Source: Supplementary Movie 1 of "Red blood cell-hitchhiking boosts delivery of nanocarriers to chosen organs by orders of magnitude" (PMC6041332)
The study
The authors adsorb nanocarriers onto red blood cells (RBCs) outside the body, inject the RBCs into blood vessels, and test where the nanocarriers go, which cells they reach and whether the method is safe.

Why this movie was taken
It is a real-time in vitro model of RBCs passing immune cells that sit inside lung vessels. Thioglycollate-elicited peritoneal macrophages from C57BL/6 mice were left to adhere inside a glass/PDMS microfluidic channel (BioFlux, 37 °C for seeding). A suspension of RBCs bearing adsorbed nanogels was then flowed through at 2 dyn/cm2. Single view: brightfield (grey) shows the cells; red is rhodamine on the nanogels. The methods say RBCs were also labelled with Alexa 488 (green), but no green is evident in the first and last frames. The methods give 10-15 min of acquisition; frame interval and scale are not stated, and the two frames checked carry no clock or scale bar. A companion movie is a replicate.

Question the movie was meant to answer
What happens to the RBCs and to the red nanogel signal when nanogel-carrying RBCs flow past adhered macrophages?

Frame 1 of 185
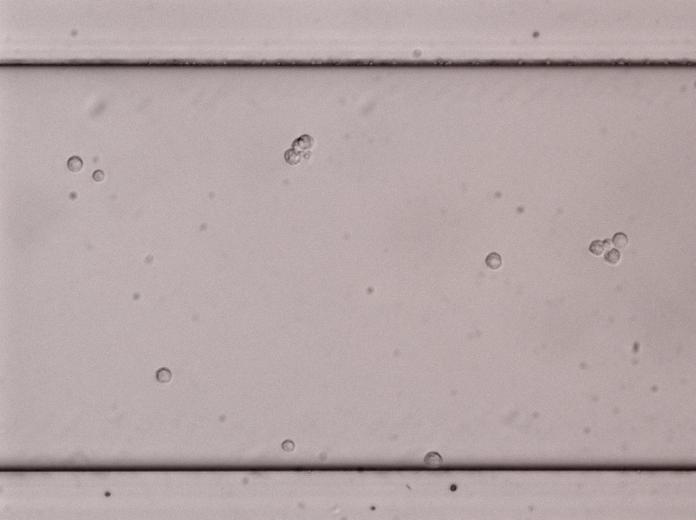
The system is a simplified lung vessel: macrophages holding onto the channel floor play the immune cells resident in lung vessels, and flowing red blood cells deliver the cargo. Thioglycollate-elicited macrophages are avid phagocytes, known from other work to bind particles through scavenger, complement and Fc receptors and to engulf them by actin-driven uptake. The nanogels are only adsorbed to the red cell membrane, so a passing contact could peel them off and hand them to a macrophage while the red cell, deformable and normally tolerated, moves on. The alternatives are that macrophages capture or engulf whole carrier cells, that they collect nanogels already shed into the fluid, or that nothing transfers at 2 dyn/cm2. Where rhodamine builds up, and whether red cells stay with it, should help separate these.

At this point the macrophages appear unloaded: about a dozen sit between the channel walls, some alone and some in two small clusters, with no evident rhodamine signal. They are round rather than spread, which probably means recent or weak adhesion. A few smaller round bodies may be other peritoneal cells. No stream of red cells is recognisable, so this frame serves as the baseline before visible delivery.

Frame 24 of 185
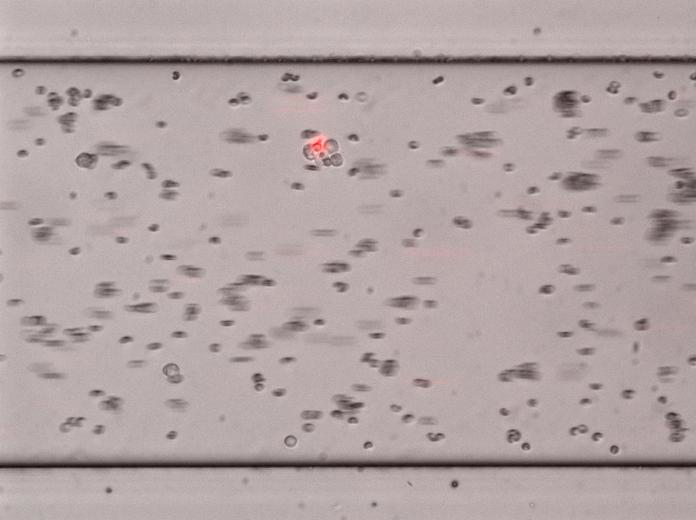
Flow has begun, and the macrophages are sorted by how firmly they grip. A small loose cell drifts from beside the upstream lone macrophage to the cluster and probably joins it as the cluster opens out. The second cluster, its lone neighbour and a cell at the side wall are gone before the first red cells arrive, supporting the earlier guess of weak adhesion.

Red cells then stream past, slower and sharper near the side walls, where flow is slowest. The cluster stays unlabelled until a dense group of red cells sweeps over it; in the next frame (18) bright rhodamine sits in the crevice above the upstream macrophage, with a pointed fragment and, soon after, a red-cell-sized ring in the same place. The signal then stays level. This fits capture of one packet, probably loaded red cells or their fragments, better than gradual stripping from many carriers; engulfment is not shown.

Two frames later a red cell lodges between the downstream macrophages and stays, so the cluster also captures whole red cells. The lone macrophages remain unlabelled despite nearby red cells.

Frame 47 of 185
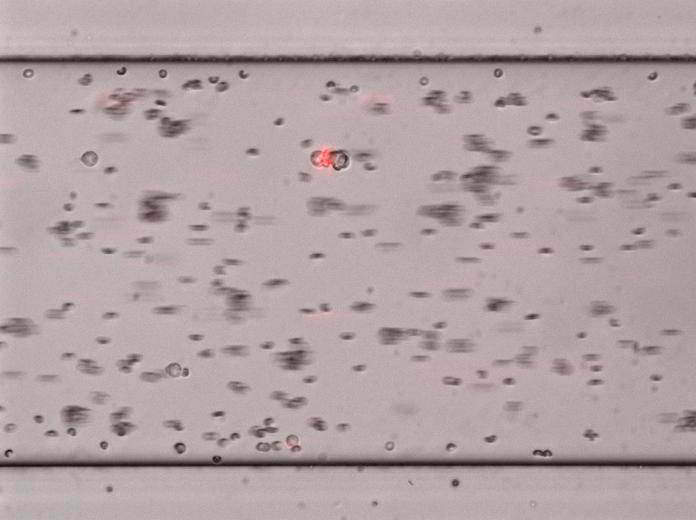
The macrophages now hold red cells as well as nanogels, although nearly all carriers keep travelling. Late in the interval (frame 42) a passing red cell sticks to the downstream flank of a lone macrophage, swings round to its lee side and stays. This is capture of a whole cell from the flow, and it brings no obvious rhodamine with it.

The cluster holds its nanogels through wave after wave of red cells, with little change in total signal. That fits the earlier idea of one large packet better than continuous stripping from many carriers. The red cell lodged at its downstream edge comes to overlap a macrophage outline; whether it lies over, under or inside that cell cannot be told.

The cluster itself closes into a compact row along the flow axis, with the signal held between the cells and reaching further over one of them. Shear drag probably packs these loosely attached cells, so the shift in rhodamine need not mean engulfment. A round cell near the side wall shows faint rhodamine at the end, possibly a second capture or just a passing carrier; the upstream lone macrophage remains unlabelled.

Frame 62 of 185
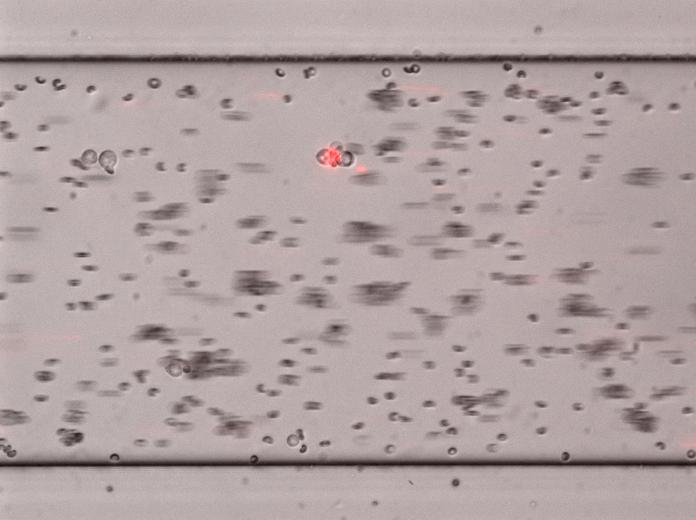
The macrophage cluster keeps its nanogels against continued shear while red cells flow past, so the cargo is bound firmly enough to outlast many contacts. Rhodamine stays speckled over and between the same cells and shows no clear stepwise gain. Shifts within the cluster probably reflect small cell movements; surface-bound and engulfed nanogels still cannot be separated. A rhodamine spot beside the cluster in the last frame could be a passing carrier or a shed fragment.

The faint signal on the cell near the side wall was gone almost at once, so it was a passing carrier or a contact too weak to hold, not lasting capture. Rhodamine streaks elsewhere show that labelled material is still arriving, yet the lone macrophages stay unlabelled. One holds a red-cell-sized body throughout without visible rhodamine, so attachment alone does not ensure detectable loading.

A macrophage-sized cell has just appeared beside another lone macrophage, probably a detached cell carried in by flow; whether it has stuck is not yet clear.

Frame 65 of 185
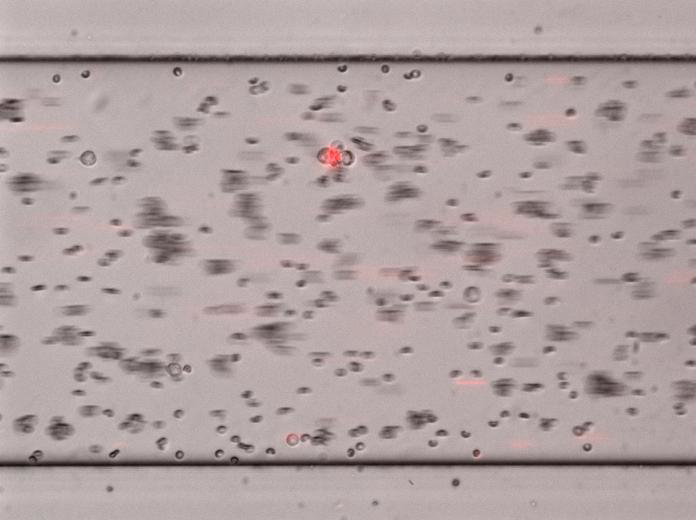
The macrophage beside the side wall may now be taking on nanogels. Rhodamine traces its rim in the latest frame, after being absent in the frames just before. A ring suggests cargo at the cell's edge rather than inside it, but the earlier signal on this cell vanished almost at once, so it must persist before it counts as capture. A loaded red cell passing over it remains possible.

The macrophage-sized visitor did not stick: it was gone by the next frame, leaving the original lone cell in place. That cell has a small point on its upstream side, possibly a membrane tether or adhesion stretched by drag. Another unlabelled cell of similar size then appears to drift through midchannel, so loose macrophages probably still travel with the suspension.

The cluster keeps its rhodamine with no clear gain while red cells pass. The macrophage holding a red-cell-sized body also remains unlabelled, so retention is continuing but remains very uneven between cells.

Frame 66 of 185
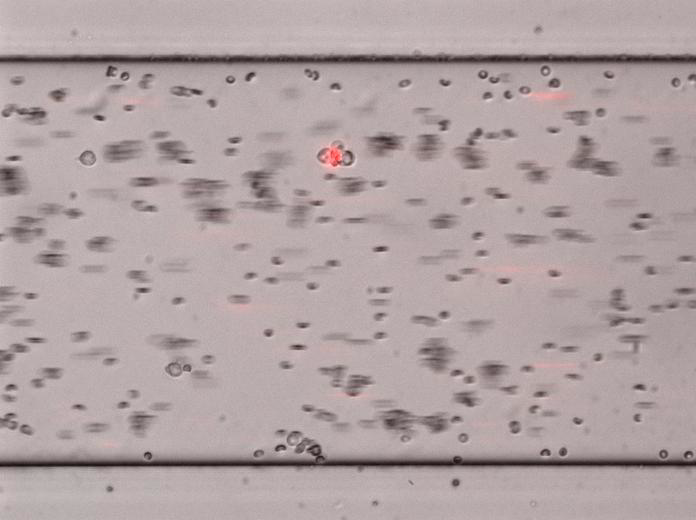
The macrophage beside the side wall did not keep its nanogels: the rhodamine on its rim is gone one frame later, though the cell is still there. This second brief signal on the same cell weakens the earlier reading that it was starting to take on cargo. A loaded red cell passing over it, or a contact too weak to survive shear, is more likely. Several red cells now crowd around it without visible rhodamine. They could be slowed by the cell and the nearby wall, or simply be a passing group.

The cluster keeps its signal in the same place while the red cells around it are replaced, so its hold on the cargo is much stronger than that brief association. The lone macrophage with the upstream point keeps both its place and its shape, which fits an anchored tether. The other still holds its red-cell-sized body, on its downstream side where drag is probably reduced, and neither is labelled. The drifting midchannel cell has gone, confirming that it was not attached.

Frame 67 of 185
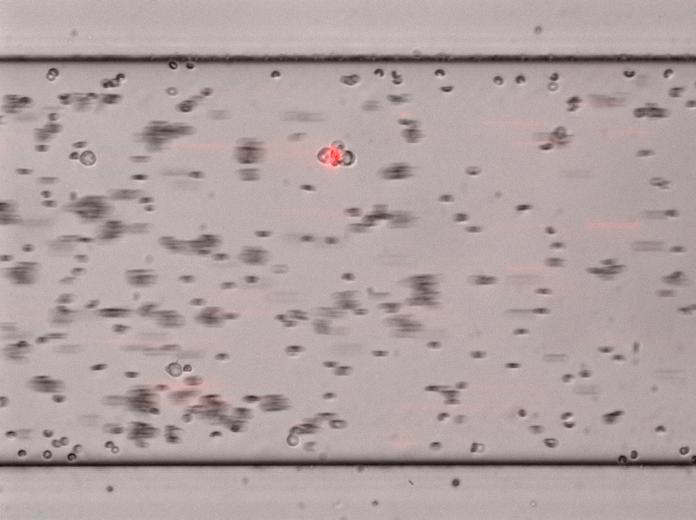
The macrophages are meeting red cells at close range without visibly taking cargo from them. A red cell now touches the upstream side of the lone macrophage that had the small point there, with a second red cell just beside it. The touching cell is fairly sharp, so it may be slowed or briefly held where flow divides around the macrophage, but one frame cannot separate this from a pass. No rhodamine appears at the contact, and the red cell obscures the proposed tether.

Most of the red cells crowding the side-wall macrophage have moved on while it stays, unlabelled, so they were mainly passing or briefly slowed. The other lone macrophage keeps its red-cell-sized body and stays unlabelled, although a clump of red cells with diffuse rhodamine passes nearby. Labelled material is therefore still arriving, and proximity alone does not load a cell detectably. The cluster holds its nanogels unchanged.

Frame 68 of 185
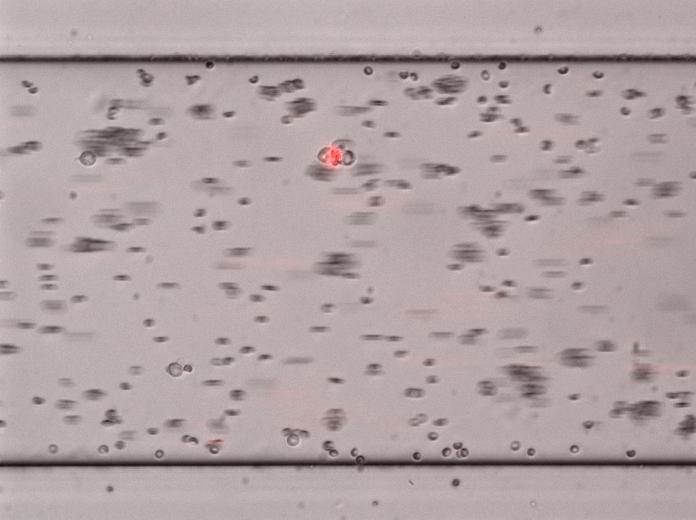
The lone macrophage let its red cell go without visibly taking cargo. The cell touching its upstream side has left, so that contact was a pass or a brief hold rather than capture, and no rhodamine remains. The small upstream point shows again in the same place, supporting an anchored tether or adhesion that had merely been hidden. A dense group of red cells now sweeps close by, again without visible loading.

The other lone macrophage, still holding its red-cell-sized body, is starting to raise a faint, clear blister on the flank beside the contact. This could be the start of a bleb or a pseudopod; one thin outline cannot decide.

The side-wall macrophage has red cells against it once more, still without rhodamine. Just upstream, a short, bright rhodamine streak lies beside red cells near the wall, probably a slow-moving carrier. Such carriers reach this cell's path, which strengthens the view that its earlier brief signals were passing cargo.

The cluster keeps its nanogels without clear gain as a new group of red cells passes alongside. Stable, bright cargo retention is therefore still confined to the cluster.

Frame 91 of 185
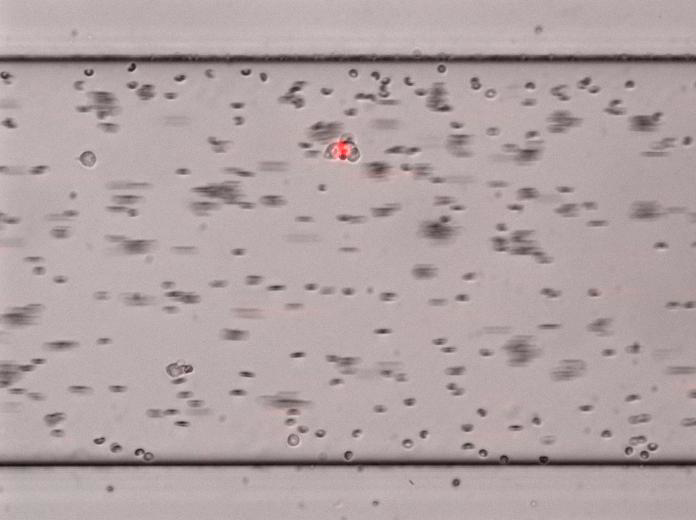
The macrophages are becoming more active while most red cells keep flowing past. The lone macrophage holding a red-cell-sized body enlarges the faint blister beside the contact into a clear, rounded protrusion over about a dozen frames. By the end the gap has closed and the body sits tightly against the cell. This could be a pseudopod beginning to wrap the body, as in phagocytosis, or a pressure-driven bleb that happens to lie there. The body still lies outside the main cell outline, so engulfment is not shown. Only a trace of rhodamine, near the detection limit, recurs on the held body and none on the macrophage, so this cell holds a red cell with little cargo.

The cluster draws from a row into a compact triangle, and its speckled rhodamine gathers into a tighter central patch while its total falls slightly. Cell-to-cell adhesion and cortical contraction probably help, along with drag. The denser patch is best read as existing nanogels brought together, and it need not mean uptake. The other lone macrophages stay attached and unlabelled as labelled material streams by.

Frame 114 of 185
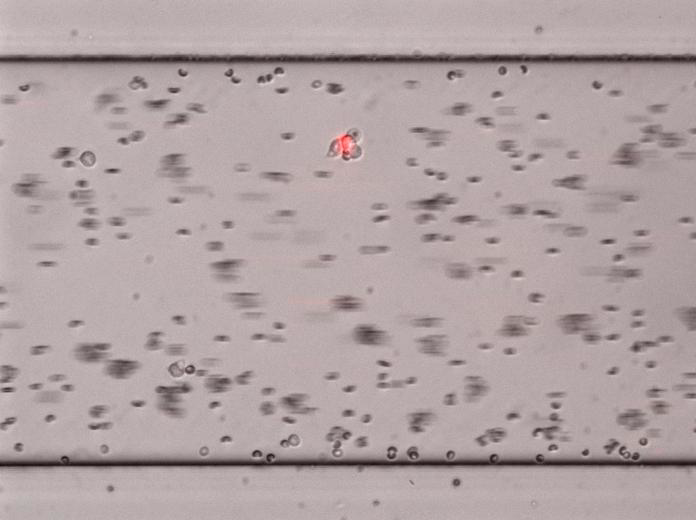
The macrophage holding the red-cell-sized body has not gone on to engulf it. Its rounded protrusion persists, but the body, pressed tight at the start, soon sits as a distinct round cell on the downstream side, joined by a narrow contact. This weakens the wrapping interpretation: a stable bleb, or a phagocytic attempt that stalled, fits better. Drag probably pulls the body outward while adhesion holds it. A faint rhodamine tint now recurs on the held body, far weaker than in the cluster and not on the macrophage itself, so this is probably a lightly loaded carrier that has kept its cargo.

The cluster keeps its nanogels while its cells shift. One cell swings out across the flow, opening the triangle into a lobed group, and the upstream cell draws to a point, probably under tension at an adhesion. Rhodamine stays concentrated where the cells meet, with no convincing gain, so its changing outline probably follows their movement.

A slow red cell briefly shows rhodamine around its outline near the side wall, then is gone: a likely intact carrier passing by. The side-wall and upstream lone macrophages remain attached and unlabelled.

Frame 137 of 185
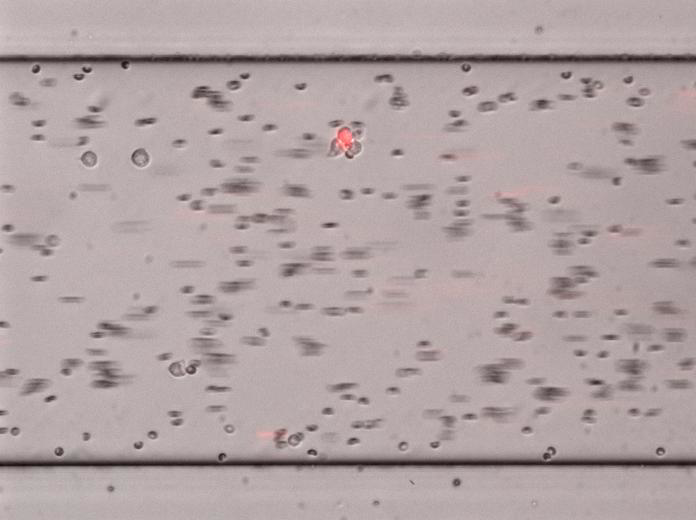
A macrophage-sized cell joins the adherent population and seems to strengthen its grip under flow. It first appears just downstream of the upstream lone macrophage (frame 117), then creeps a little over one cell diameter along the floor in progressively smaller steps while red cells stream past. Such slowing fits new adhesions forming and resisting drag, probably through integrins, though passive sticking to the glass is possible. Unlike the earlier visitor, this one stays through many frames, still round and without visible rhodamine.

The cluster keeps its nanogels as its cells repack into a rosette. Rhodamine now makes a smoother, roughly cell-sized patch with a small tail, as if covering or filling one cell. That could be uptake or nanogels spread over its surface, and there is no clear sign of new delivery.

The macrophage holding the red-cell-sized body still has not engulfed it, and its clear protrusion sinks into a low cap. Such retraction fits a bleb, or a stalled phagocytic attempt, better than progressive wrapping. The held body keeps its faint rhodamine. Rhodamine reaches the upstream side of the side-wall macrophage at the end, but its streaked form suggests a passing carrier, like those before.

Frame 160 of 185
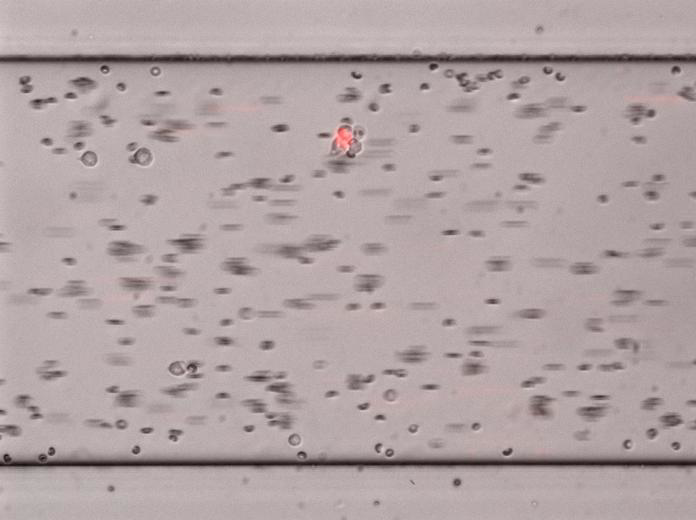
The system has settled into steady retention: the cluster keeps its nanogels, red cells keep flowing, and no other macrophage gains lasting cargo. The rhodamine patch stays on the same cells, slightly more lobed and reaching toward the pointed upstream cell by the end. With no clear gain, this probably reflects small cell movements or redistribution of cargo already held; surface binding and uptake remain unresolved.

The newly arrived macrophage has nearly stopped, creeping only a fraction of its diameter downstream. That supports strengthening adhesion, although it stays round rather than spreading. Red cells touch it and the lone macrophage upstream without leaving visible rhodamine.

The side-wall macrophage loses its rhodamine promptly and stays unlabelled, so that signal was another passing carrier. The macrophage with the red-cell-sized body still holds it outside, on its downstream side. Such prolonged contact without progress further favours stable attachment or stalled phagocytosis over active engulfment.

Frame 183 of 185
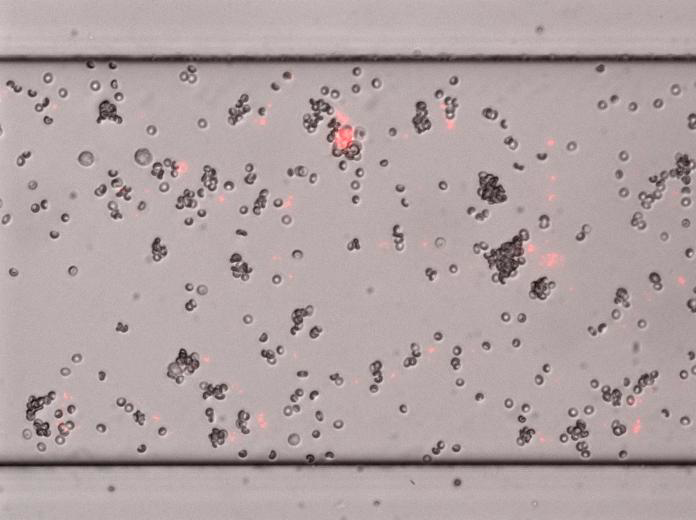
Flow has abruptly slowed (from frame 177), and the red cells now show how they travel: as single biconcave cells and as tight clumps. The clumps are probably not new, because similarly dense groups swept past as smears before. Nanogels may bridge neighbouring membranes, but this depends on the carrier: polystyrene particles agglutinated red cells while lysozyme-dextran nanogels did not (PMC5785499), so red cell handling or aggregation could also contribute. Drift continues at roughly two to three macrophage diameters per frame near the sides and five in midchannel.

Rhodamine patches often lie just downstream of clumps, more widely offset in midchannel where flow is faster. This fits nanogels still on moving red cells, imaged slightly after brightfield, better than free cargo. A multicell clump is therefore a plausible source of the cluster's original bright packet, which appeared just after a dense group swept over it.

The cluster keeps its rhodamine through the slowdown. Red cells now crowd it, and the signal extending beyond its edge may belong to a passing clump. Two red cells stay against one flank of the macrophage with the red-cell-sized body over the last frames, while a clump covers it; lasting capture is unproven. The other lone macrophages remain attached and unlabelled.

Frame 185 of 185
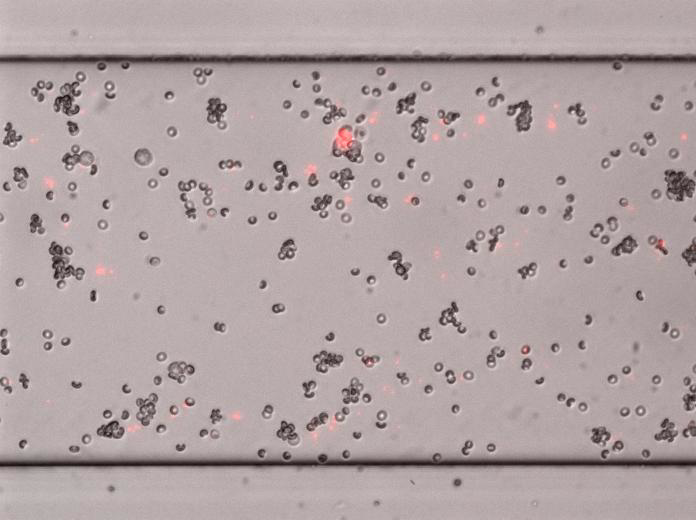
The slowed flow lets passing carriers be told apart from held ones. The cluster keeps its compact rhodamine patch, while the signal beyond its edge moves downstream with a passing red cell clump, so that part was never captured. One red cell stays at the cluster's upstream tip and several pile on its downstream macrophage in all of these frames, so weaker drag probably lets more whole carriers lodge.

The clump covering the macrophage with the red-cell-sized body moves on, but that body stays, as do two red cells on its flank, without clear new rhodamine. Red cells now crowd the side-wall macrophage and the upstream lone cell, again without clear loading; these contacts are too recent to count as capture.

The largest midchannel clump and its rhodamine advance together at near-constant spacing, supporting nanogels on moving cells imaged with a delay. It passes a smaller clump that was ahead of it before they overlapped and is now left behind, so these are probably two clumps moving at different heights rather than one breaking up.

Overall, most red cells pass, a few are held, and one macrophage cluster retains bright cargo. Trapped carrier material is a likely source; transfer to the macrophages and engulfment remain unresolved.

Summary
Adherent macrophages act as stationary traps, while shear drag pulls on everything they hold. Times are frame numbers because no frame interval is given. At frame 1 the macrophages are round and show no rhodamine. Starting flow sweeps several away before the red cells arrive. A dense group of red cells sweeps over the remaining cluster at 17, and bright rhodamine sits in its crevice at 18, with red-cell-sized material in the same place. The cluster keeps this signal to 185 as its cells repack from a row (about 47) to a triangle (91) and a rosette (137); the signal grows more compact without clear further delivery. Whole red cells are held too: one lodges in the cluster from 20, and one sticks to a lone macrophage at 42 and stays to the end, with only a faint rhodamine tint. The other lone macrophages gain no lasting rhodamine; brief signals at the side-wall cell (47, 65, 137) each vanish, as expected of passing carriers. Another macrophage-sized cell arrives at 117 and nearly stops by 160, still unlabelled. When flow slows (from 177), red cells are seen as single cells and clumps, with rhodamine travelling with some of them, and more red cells rest on the macrophages.

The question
The movie answers partly. Most red cells pass the macrophages and leave, a few are caught, and bright nanogel signal stays with one cluster. Onset in one step, right after a dense red cell group and with red-cell-sized material in the label, favours trapping of loaded carriers or their fragments over gradual stripping, although a nanogel clump is not excluded. In the companion replicate, macrophages in a larger cluster also hold red cells, and rhodamine builds up on and beside them over many frames, which supports carrier capture there. Neither movie resolves nanogels leaving a red cell that then moves on. Retention under flow shows firm association, but brightfield with one nanogel label cannot separate surface binding from engulfment. Capture is not general: lone macrophages touched by red cells stay unlabelled (68, 160). With no bare-red-cell or free-nanogel control, efficiency cannot be judged.

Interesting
1. Many red cells travel in tight clumps (177-185). Nanogels may bridge their membranes, which could affect safety and deliver cargo in packets. Yet in other work lysozyme-dextran nanogels did not agglutinate red cells, whereas polystyrene particles did (PMC5785499). Clumping is clear; its cause is uncertain. Compare bare and loaded red cells across nanogel doses and shear rates.

2. Bright cargo is confined to the cluster. Crevices between its cells may trap carriers mechanically, or its cells may be more adhesive or active. The replicate's loaded cells also lie in a cluster, but it has no lone macrophages for comparison, so confidence is low. Compare many single and clustered macrophages, with actin inhibition and inert cell-sized beads, using confocal imaging with membrane dye to locate nanogels.

3. One macrophage holds a red cell from 42 to 185. A clear protrusion starts beside it at about 67, is prominent by 80 and sinks after about 115, without visible engulfment. This could be stalled phagocytosis, perhaps restrained by CD47, or simple adhesion beside a bleb. Attachment is certain; mechanism is not. Image labelled red cells and macrophage actin, and block CD47-SIRPα.

